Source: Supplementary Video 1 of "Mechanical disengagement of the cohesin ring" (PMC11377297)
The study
The authors use purified fission yeast cohesin, a ring-shaped protein complex, and single-molecule fluorescence (TIRF) microscopy with optical tweezers to ask how individual cohesins are attached to DNA and how they respond to force.

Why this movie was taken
It is one of the controls on how loaded cohesin is associated with DNA. There are no cells. Phage λ-DNA (48.5 kb) is tethered by its two ends to the surface of a flow cell; cohesin is loaded with its loader and ATP, and only complexes that resist high-salt washing are studied. The restriction enzyme XhoI, which has a single cutting site in λ-DNA, is then used. DNA is stained with Sytox Orange and cohesin carries a fluorescent dye. The colours are not stated; most likely DNA is grey-white and cohesin magenta. Single panel; no force is applied. The printed clock runs from 00:00 to 04:40 min:s, apparently about 1 s per distinct frame. When XhoI was added relative to the clock is not stated. Scale bar 5 µm.

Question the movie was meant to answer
What happens to the DNA and to the cohesin on it when XhoI is present?

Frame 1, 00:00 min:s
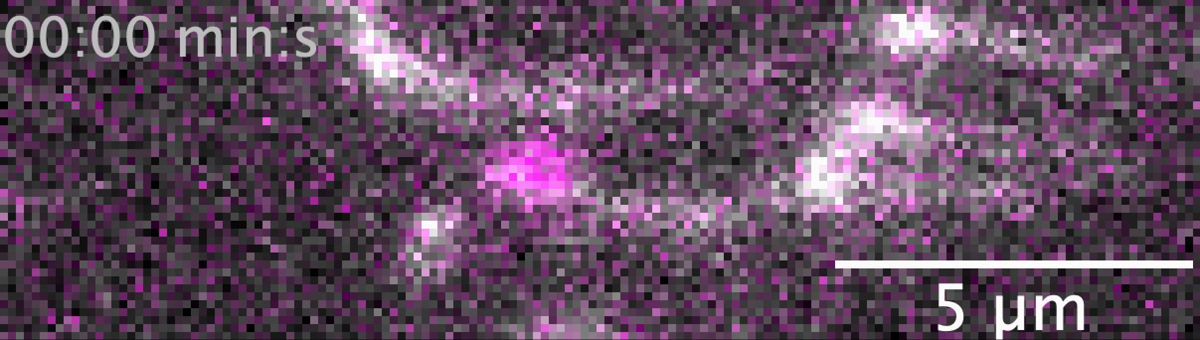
Cohesin is a ring-shaped SMC complex: Psm1 and Psm3 form a long coiled-coil V with ATPase heads, closed by the kleisin Rad21. In cells it holds sister chromatids together, and its loader, Mis4-Ssl3, uses ATP to help DNA enter the ring. A complex that survives high salt has lost most simple electrostatic contacts, so it is thought to encircle the DNA. Such a ring should slide along the duplex but be unable to leave while both ends are anchored. XhoI tests this: one double-strand cut, about 33.5 kb from one end of λ, would make two free ends from which a sliding ring could escape, whereas a complex gripping DNA directly could stay on its fragment.

At the start the DNA of interest appears uncut. Its faint Sytox-stained strand begins close to cohesin, where one anchor probably lies, passes the foot of a brighter neighbouring DNA and fades toward a far anchor probably about 8 µm away. That is roughly half of λ's 16 µm contour, so the molecule is slack and thermal motion blurs it. Cohesin sits near one anchor as a single broad spot; movement during the exposure or several complexes could explain its width. A compact stained DNA lies just outside that anchor without a visible join, so it may be a separate molecule. One frame cannot show whether cohesin slides.

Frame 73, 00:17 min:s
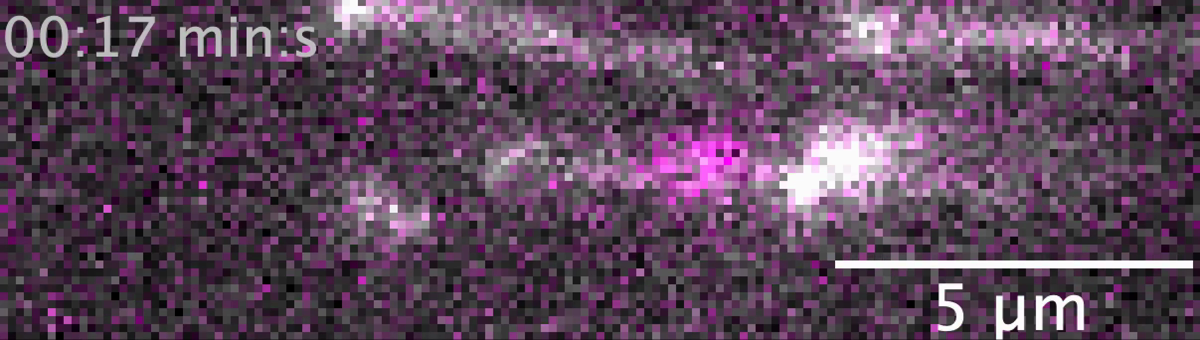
Cohesin is sliding along an uncut λ-DNA. For the first 16 s it stays within about 1.5 µm of the same anchor, wandering outward by up to about 1.3 µm at 00:09 and returning. Between 00:16 and 00:17 it then covers about 2.7 µm in one second, reaching a point beside the bright foot of the neighbouring DNA, roughly the middle of its own molecule. Sytox-stained DNA remains visible where cohesin had been, which argues that the complex changed position on the DNA rather than being carried by a swinging strand, although slack DNA may account for the smaller excursions.

This fits a ring that encircles the duplex loosely and diffuses thermally. Fission yeast cohesin is reported to diffuse at about 3.8 µm²/s [cited in PMC5167347], which gives 2 to 3 µm in a second without any motor, but one large displacement cannot exclude directed movement. The lingering may reflect chance, a transient contact, or a weak flow that presses the ring toward this anchor. Because the DNA is slack, the distance travelled along its contour is probably longer than it looks.

I see no recoil or loss of the strand, so XhoI has not visibly cut it, and cohesin has stayed on.

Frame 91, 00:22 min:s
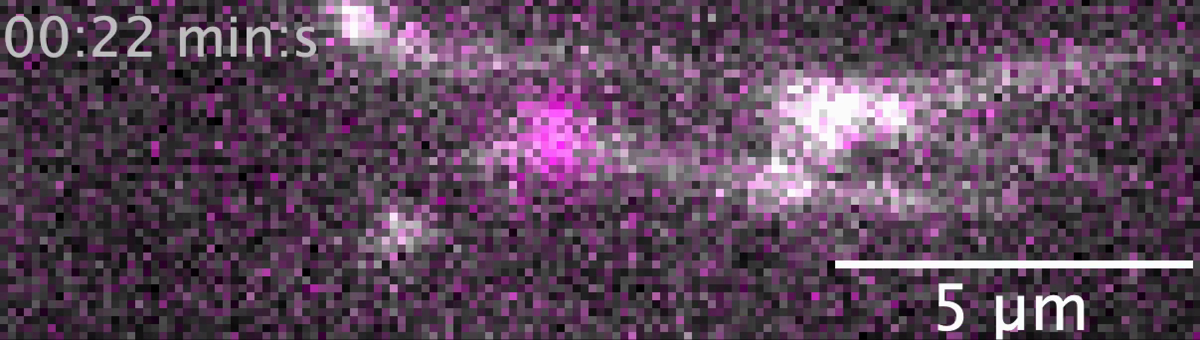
Cohesin slides back along the still-intact λ-DNA, so it moves in both directions, as expected for a thermally diffusing ring rather than a motor with a fixed direction. Within about a second it covers roughly 1.8 µm back toward its nearby anchor. It then hesitates, continues in smaller steps to that anchor by 21 s, and has turned outward again by about 0.8 µm at 22 s. The uneven steps and reversals weaken the directed-movement alternative raised earlier.

At 19 s the strand is sharper, and Sytox-stained DNA shows on both sides of cohesin, making continuity through it more convincing. By 22 s cohesin and the adjoining DNA have shifted sideways together, so the complex rides the slack strand's fluctuations, which account for some of its apparent movement. Cohesin turns back at the nearby anchor without leaving, consistent with a ring blocked by the surface attachment; its earlier turn, beside the bright neighbouring DNA, came well short of the far anchor and needs only chance or flow. XhoI has still not visibly cut this molecule.

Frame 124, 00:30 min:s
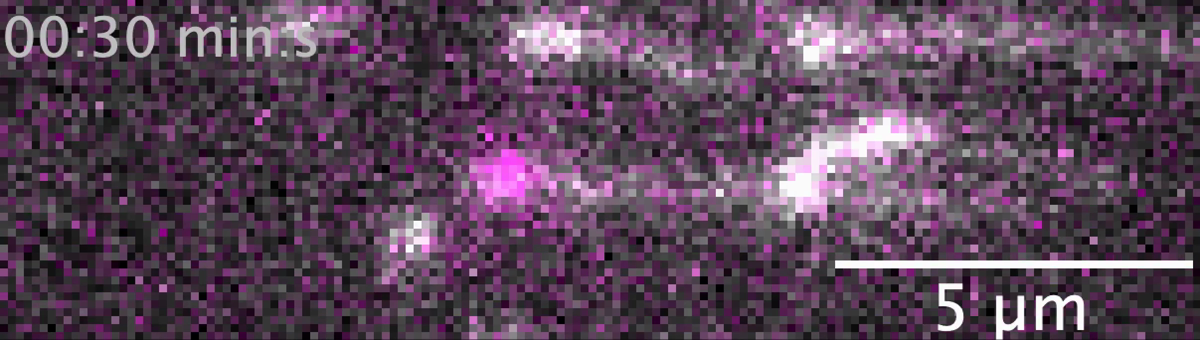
XhoI has probably cut a neighbouring λ-DNA, while the cohesin-bearing molecule shows no break. Through 22 s the neighbour runs continuously from its anchor. At 23 s a gap opens and persists: the bright DNA at that anchor recoils about a micrometre outward, and the rest of the molecule ends in a bright tip that shifts by up to about 1.5 µm between frames, as expected of a free DNA end. Both new ends trail in the same direction, so a weak buffer flow probably stretches them from their anchors. The enzyme at the site is not visible, and breakage by light damage could look similar.

Cohesin again moves both ways on its intact DNA: it is at its nearby anchor at 23 s, appears stretched along the strand about 1.3 µm away at 24 s, probably because it moved during exposure, and is back by 25 s. It then lingers until 30 s while the DNA toward the far anchor bows and straightens, so the strand is still slack. The same flow may hold the ring near this downstream anchor: high-salt-resistant human cohesin is pushed to the ends of doubly tethered λ-DNA by flow [PMC5167347].

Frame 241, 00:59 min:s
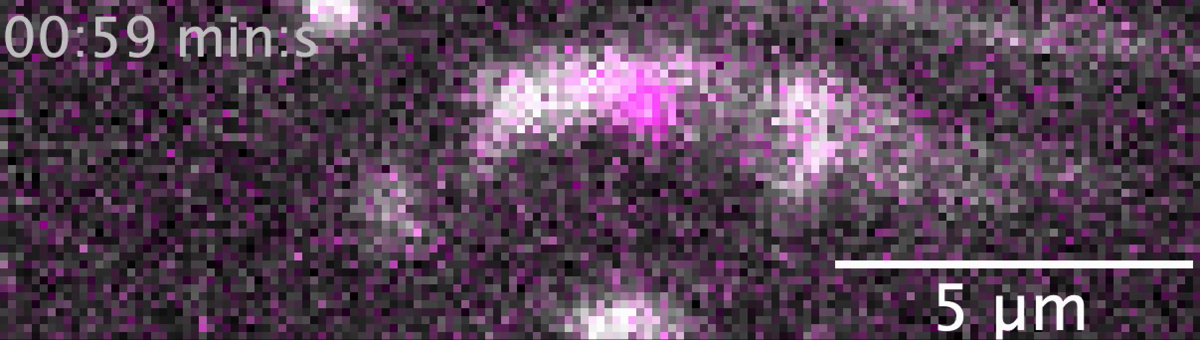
Cohesin stays on a λ-DNA that is still held at both ends, and makes brief excursions away from its nearby anchor. For most of 30 to 58 s it wanders within about a micrometre of that anchor, but at 00:45 and 00:53 it is found 1.5 to 2 µm farther along the strand and a second later is back. Its strand keeps one fixed end and keeps running toward the far anchor. The unstained gap between this strand and the compact DNA outside it has been there from the start and does not mean a cut; that compact DNA is probably another molecule.

The neighbour's cut end wanders by more than a micrometre, strengthening the case for a free end there. It swings down beside cohesin at 40 s and has separated by 41 s, which argues against a stable bridge.

At 00:45 and again at 00:59 the cohesin-bearing strand bows sideways into a bright arch, probably overlapped by the neighbour's free end, with cohesin about 2 µm from its usual place. The arch still springs from the same anchor, and stained DNA lies on both sides of cohesin, so bowing of a slack molecule and sliding along it both contribute. A ring on DNA without a free end has nowhere to leave.

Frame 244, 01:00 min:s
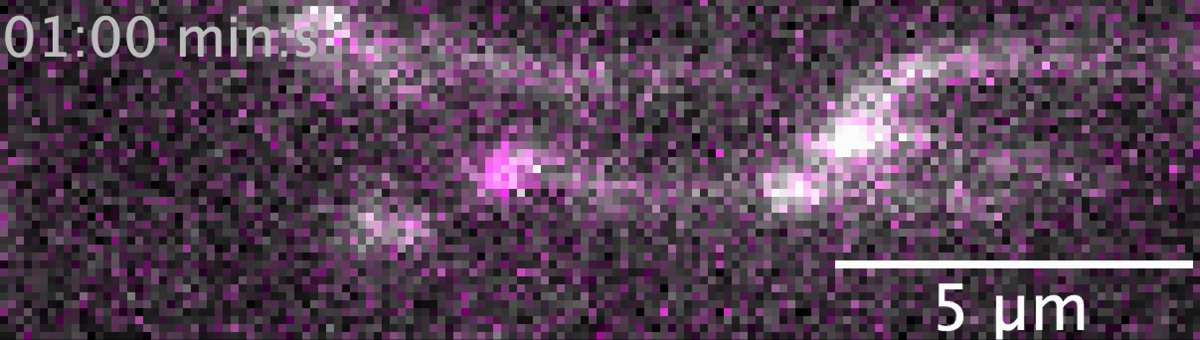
The cohesin-bearing λ-DNA and its cut neighbour have separated, so their overlap in the bright arch was transient and cohesin did not hold them together stably. Within about a second the slack strand straightens back and cohesin returns roughly 2 µm to its nearby anchor. A faint Sytox-stained strand again runs behind it toward the far anchor along its former path. A molecule held at both ends does exactly this when a sideways thermal bow relaxes, and cohesin also had DNA between itself and the anchor during the arch, so some of its return was probably sliding along the strand.

The neighbour now extends its free end as a faint strand that reaches back close to its former anchor, which shows how far the long cut fragment can stretch in the weak flow. Being near that anchor again for one second is not rejoining, as no ligase is expected. Cohesin has not come off, as expected while its own DNA has no visible end.

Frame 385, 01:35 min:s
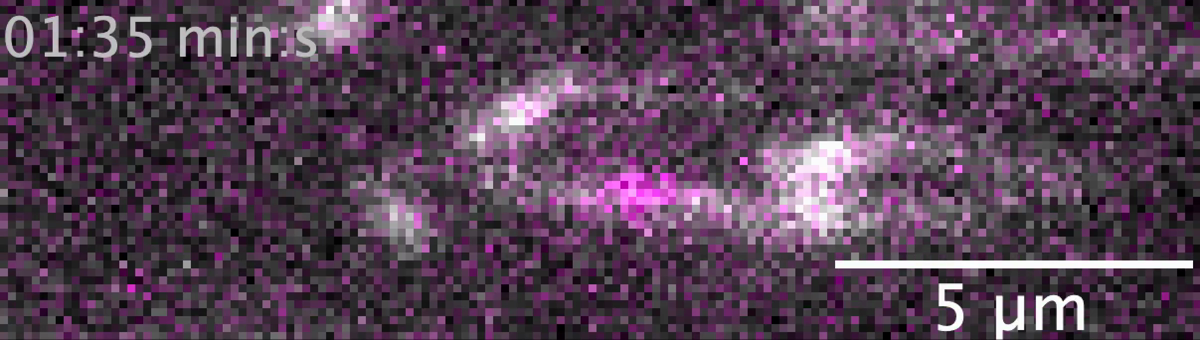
Cohesin keeps returning to its nearby anchor after short trips along the still-intact λ-DNA. Most of the time it lies within about a micrometre of that anchor, but it is 2.4 µm farther out at 01:15 and back a second later, about 1.2 µm out at 01:29 and largely back by 01:30, and about 1.5 µm out again at 01:35. On these trips Sytox-stained DNA is visible both between cohesin and the nearby anchor and on toward the far anchor. Cohesin has therefore changed place on the strand, as a loosely encircling ring would. Trips go only one way because the anchor blocks the other, and weak flow toward this anchor probably shortens them.

Bright DNA overlaps cohesin at 01:11 and 01:17. In the same flow, slack from the whole molecule should collect beside the downstream anchor, so this is more likely folded slack than a coiled free end. Whether cohesin itself gathers any DNA there cannot be told.

The neighbour's bright tip swings widely, with its strand trailing toward its own remaining anchor, as a one-ended fragment does. XhoI has not yet visibly cut the DNA that carries cohesin.

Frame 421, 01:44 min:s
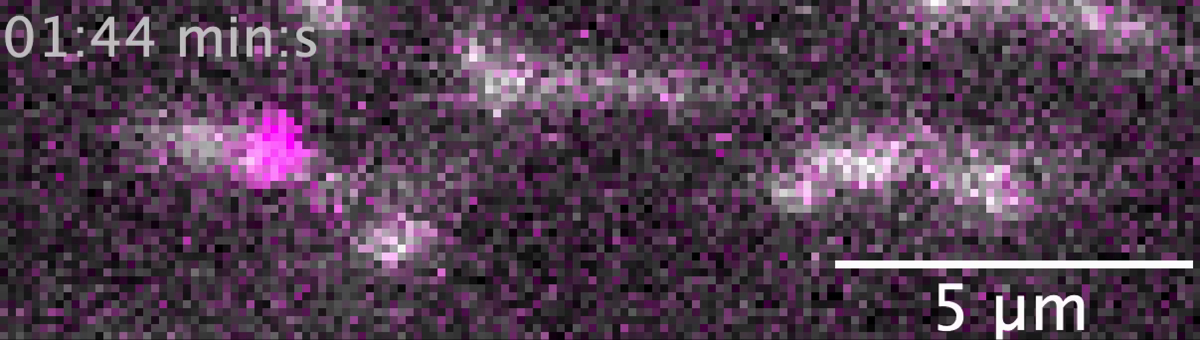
XhoI has probably just cut the cohesin-bearing λ-DNA, between cohesin and the far anchor. From 01:36 cohesin is mostly near its nearby anchor, with a trip of nearly 2 µm at 01:40 and another underway at 01:43, when the strand still runs from the nearby anchor through cohesin to the far side. By 01:44 that strand is gone along its whole visible length. Cohesin has jumped about 4.6 µm, past the nearby anchor to its outer side, where the DNA now trails in the probable flow.

Two remnants appear at once, as one double-strand break requires: the fragment carrying cohesin, which has pivoted about its nearby anchor, and a new compact DNA near the far anchor, which fits the other arm recoiled to a short coil. A strand held at both ends could not swing that far.

DNA extends about 2 µm beyond cohesin, so the complex rides inside the fragment rather than at its tip. It survived the cut, but now has a free end to escape from. The enzyme is not visible, and λ-DNA can also break spontaneously under illumination, so XhoI is the likely rather than the shown cause.

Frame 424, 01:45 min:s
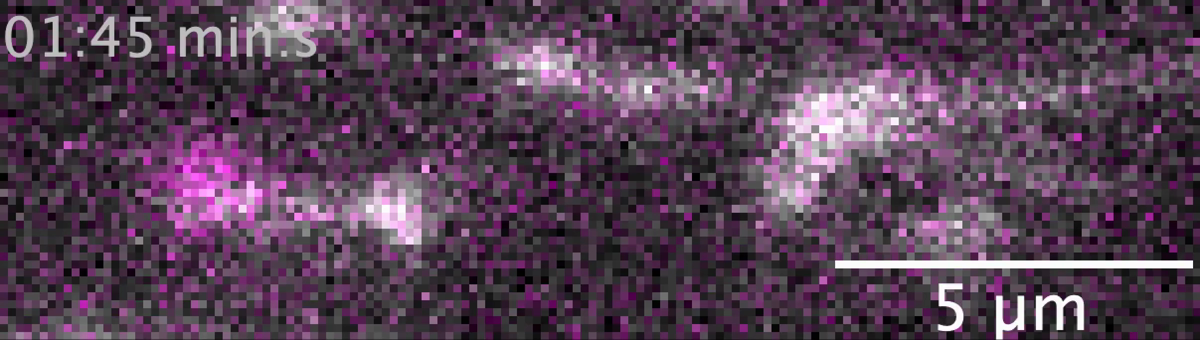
The DNA fragment carrying cohesin still trails from its one remaining anchor, which strengthens the case for a cut. A second after the jump, cohesin remains on the outer side of that anchor with a Sytox-stained strand behind it, overlapping the compact DNA that lies there. An intact molecule would have pulled it back toward the far anchor, and no strand is seen crossing that space.

Cohesin now lies about 3.8 µm from its anchor, up from roughly 2.7 µm, and within about half a micrometre of the visible free end. It has probably slid outward, though the tip coiling back toward it would contribute; one frame cannot separate these. Its signal is broader and dimmer, most likely because the loose fragment moved during exposure, so I would not read this as loss of complexes. Cohesin has not visibly escaped.

Near the far anchor the new compact DNA remains, as expected of the other cut arm. The brighter arch beside it was there before the cut, so it is probably a separate, uncut molecule.

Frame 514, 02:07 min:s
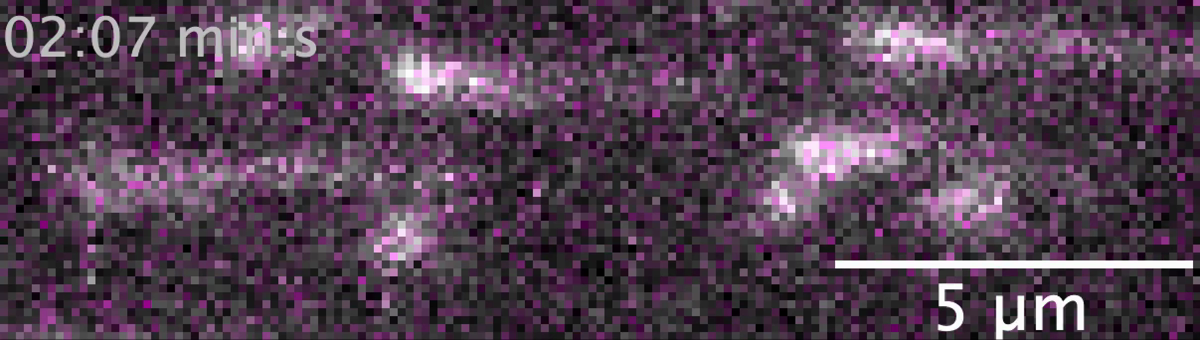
Cohesin has come off the DNA while the DNA stays behind, most likely because the ring slid over the free end. It does not leave from the tip at once: at 01:46 it has travelled more than 3 µm back to within about half a micrometre of the anchor, with the fragment trailing beyond it, and at 01:47 it is mid-fragment, about 2.3 µm from the anchor, as bright as before. By 01:48 its signal has dropped to background in one step, and it does not return through 02:07. The Sytox-stained fragment remains, reaching about 4 to 6 µm from its anchor, so cohesin was not lost with a detached piece of DNA.

The two-way shuttle shows a ring diffusing fast along a one-ended strand, not simply swept off by flow. The escape was not caught: nearly 3 µm of DNA still lay beyond cohesin a second earlier. Cohesin had just crossed a similar distance in one second, so diffusion is fast enough, with probable flow helping. A complex gripping the DNA directly should have stayed on, so this fits topological loading: high salt cannot remove the ring, but opening the DNA can. One-step bleaching could look the same, though loss within four seconds of the cut, after more than 100 s without dimming, makes it less likely.

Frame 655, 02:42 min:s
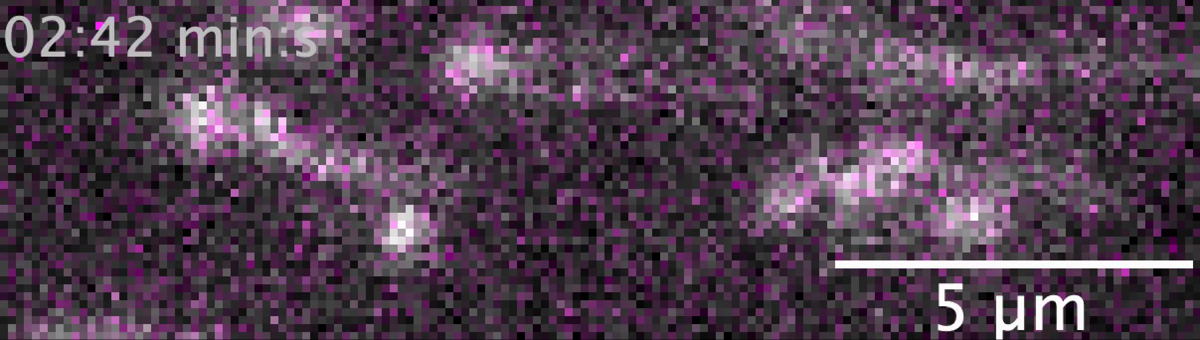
The cut λ-DNA stays tethered by one end and keeps fluctuating, and no cohesin visibly returns to it. From 02:07 to 02:42 the fragment pivots and shifts between about 3 and 6 µm long, but never crosses back to the far anchor. Its longest reach exceeds the roughly 5 µm contour of the shorter, 15 kb XhoI arm, so this is more probably the 33.5 kb arm, partly coiled; the compact remnant near the far anchor, only a micrometre or so long, would then be the 15 kb arm. The free end is often brightest, probably because tension falls toward it in flow and the DNA coils there.

No compact cohesin spot reappears, so a brief dim phase of the dye looks unlikely, although permanent bleaching would look the same. Reloading is not expected if loader and ATP were washed away.

The neighbour's tip also swings freely. The arched DNA near the far anchor folds and unfolds from one fixed foot, as it did before the cut, and is probably a separate, doubly anchored slack molecule; the bright spot that looks like its second foot is more likely the short cut remnant lying under it.

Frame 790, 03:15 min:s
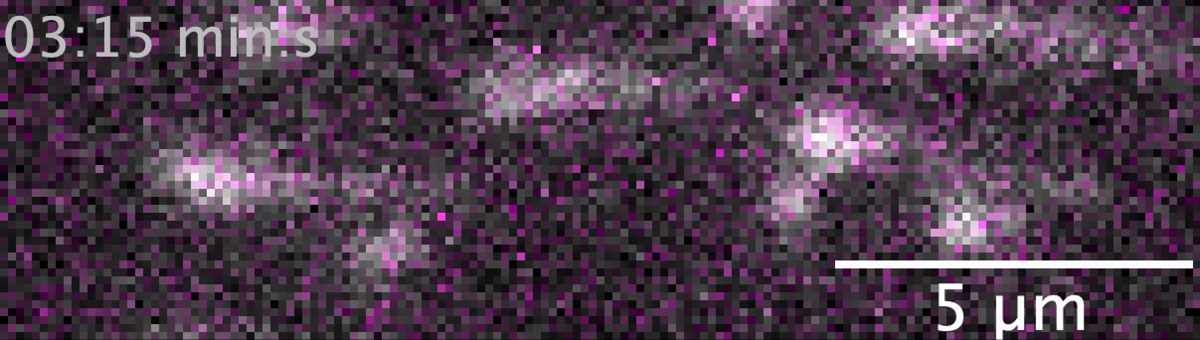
Little has changed: the cut λ-DNA stays tethered and fluctuates in probable gentle flow, and no distinct cohesin spot reappears. From 02:42 to 03:15 its free end swings about 1 µm sideways and back and lies between roughly 3.5 and 6 µm from its anchor, brightening and spreading as the DNA there coils and uncoils. It always trails away from the far anchor and never rejoins it. That is how a DNA held at one end should behave, so the cut looks irreversible here. No ligase is expected to reseal it.

The fragment's fixed end lies about a micrometre past the compact stub, with no clear join at 02:56, and matches the place where the intact strand ended before the cut. The stub is therefore probably separate DNA, and the fragment pivots on its original anchor.

The arched DNA near the far anchor folds and straightens over a foot that stays put, supporting a separate, doubly anchored slack molecule, while the short cut remnant beside it remains a compact spot. The arch meets the neighbouring strand at 02:48 and near 03:05 but separates each time, so nothing stably bridges them.

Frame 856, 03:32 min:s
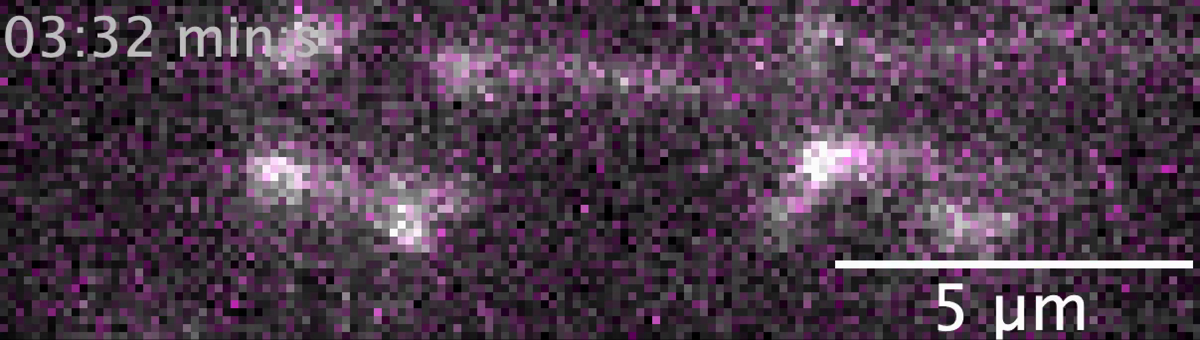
The cut λ-DNA is still tethered by one end and no distinct cohesin spot returns to it, so the outcome has not changed. Its free end swings from side to side, stretches at 03:18, and by 03:32 has recoiled to about 3.5 µm from its anchor, compared with roughly 4.6 µm at 03:15. This is probably a thermal fluctuation of a coiled strand in weak flow. At 03:18, 03:21 and 03:32 the fragment lies across the compact stub, which looks like a link, but some DNA still extends past the stub to the same fixed end, so overlap is the likelier reading.

The arched DNA near the far anchor rises at 03:24 with its apex against the neighbouring strand, collapses onto its fixed foot by 03:26, and has arched again by 03:29. Together with the compact cut remnant about 3 µm away it forms an inverted V, though the two are probably different molecules. The arch still behaves as DNA held at both ends. If so, XhoI has not cut every DNA, perhaps because digestion is incomplete or dye binding slows the enzyme.

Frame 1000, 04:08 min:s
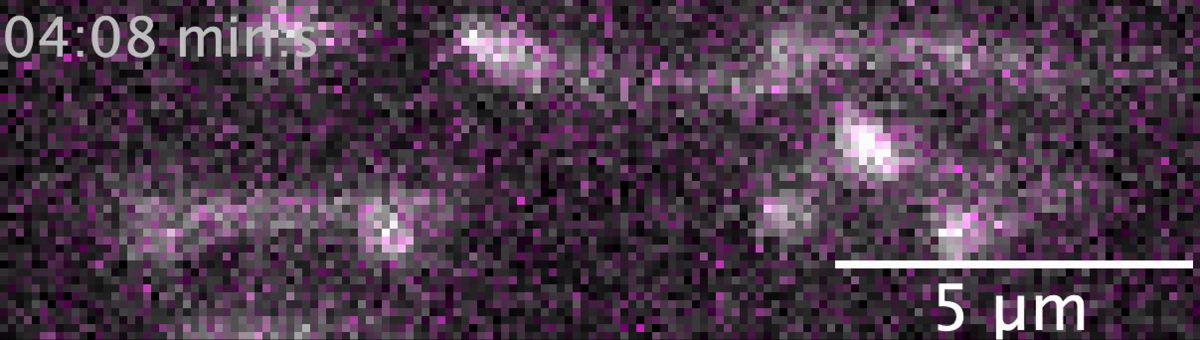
The cut λ-DNA keeps coiling and stretching about one fixed end, and no distinct cohesin spot comes back, so the result of the digestion has not changed. Its free end lies nearly 5 µm from the attached end at 03:38, shortens to about 3.5 µm with a bright, coiled tip by 03:50, reaches nearly 6 µm at 03:58 and about 5 µm at 04:08. Such reversible changes fit a flexible polymer in weak flow, and the longest reach again favours the 33.5 kb arm.

At 03:38 the attached end lies about 1 µm from the compact stub with no stained link, and at 03:44 it still passes beside it. The stub is therefore probably separate DNA.

At 03:44 the fragment appears continuous with the neighbour, but they are apart by 03:50, so they probably only overlapped. The arched DNA near the far anchor keeps its foot in place while its apex moves, touching the neighbour at 04:02 and compacting by 04:08; it still behaves as an uncut, doubly held molecule. The compact cut remnant stays about 2.5 to 3 µm from that foot.

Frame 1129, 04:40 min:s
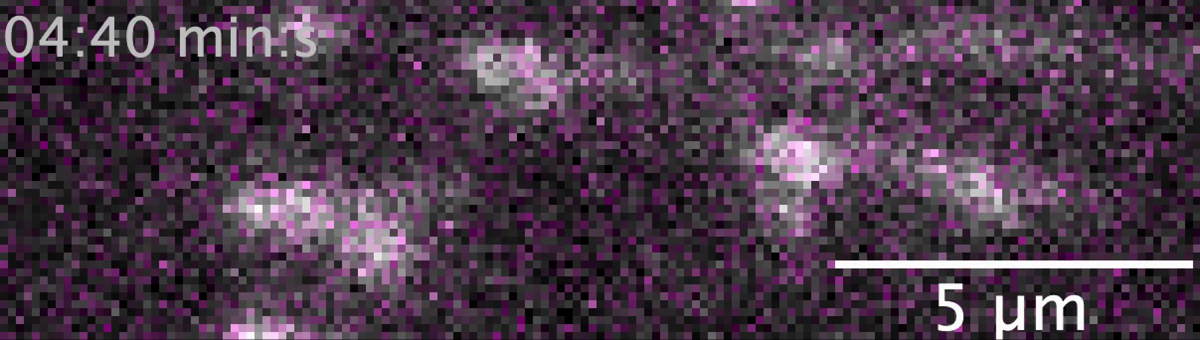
The cut λ-DNA ends the movie as a one-ended tether, and no distinct cohesin spot has returned to it in nearly three minutes. Between 04:08 and 04:40 its free end reaches roughly 5 µm from its anchor at 04:29, then recoils to about 3.5 µm with more compact DNA, as a flexible polymer does in weak flow. The fragment lies across the compact stub at 04:19, 04:29 and 04:40, but its fixed end is still the place where the uncut strand ended, so the stub is probably only overlapped.

The doubly held molecule near the far anchor spreads into an arch at 04:29, bunches up at 04:35, and relaxes toward its fixed foot by 04:40, next to the short remnant of the cut DNA. It overlaps the neighbour on the way, without a lasting bridge.

Overall, cohesin stayed on λ-DNA until a probable XhoI cut, shuttled along the cut fragment for about three seconds, and disappeared while the DNA remained. This fits a topologically loaded ring sliding off an end, although one molecule alone cannot exclude bleaching.

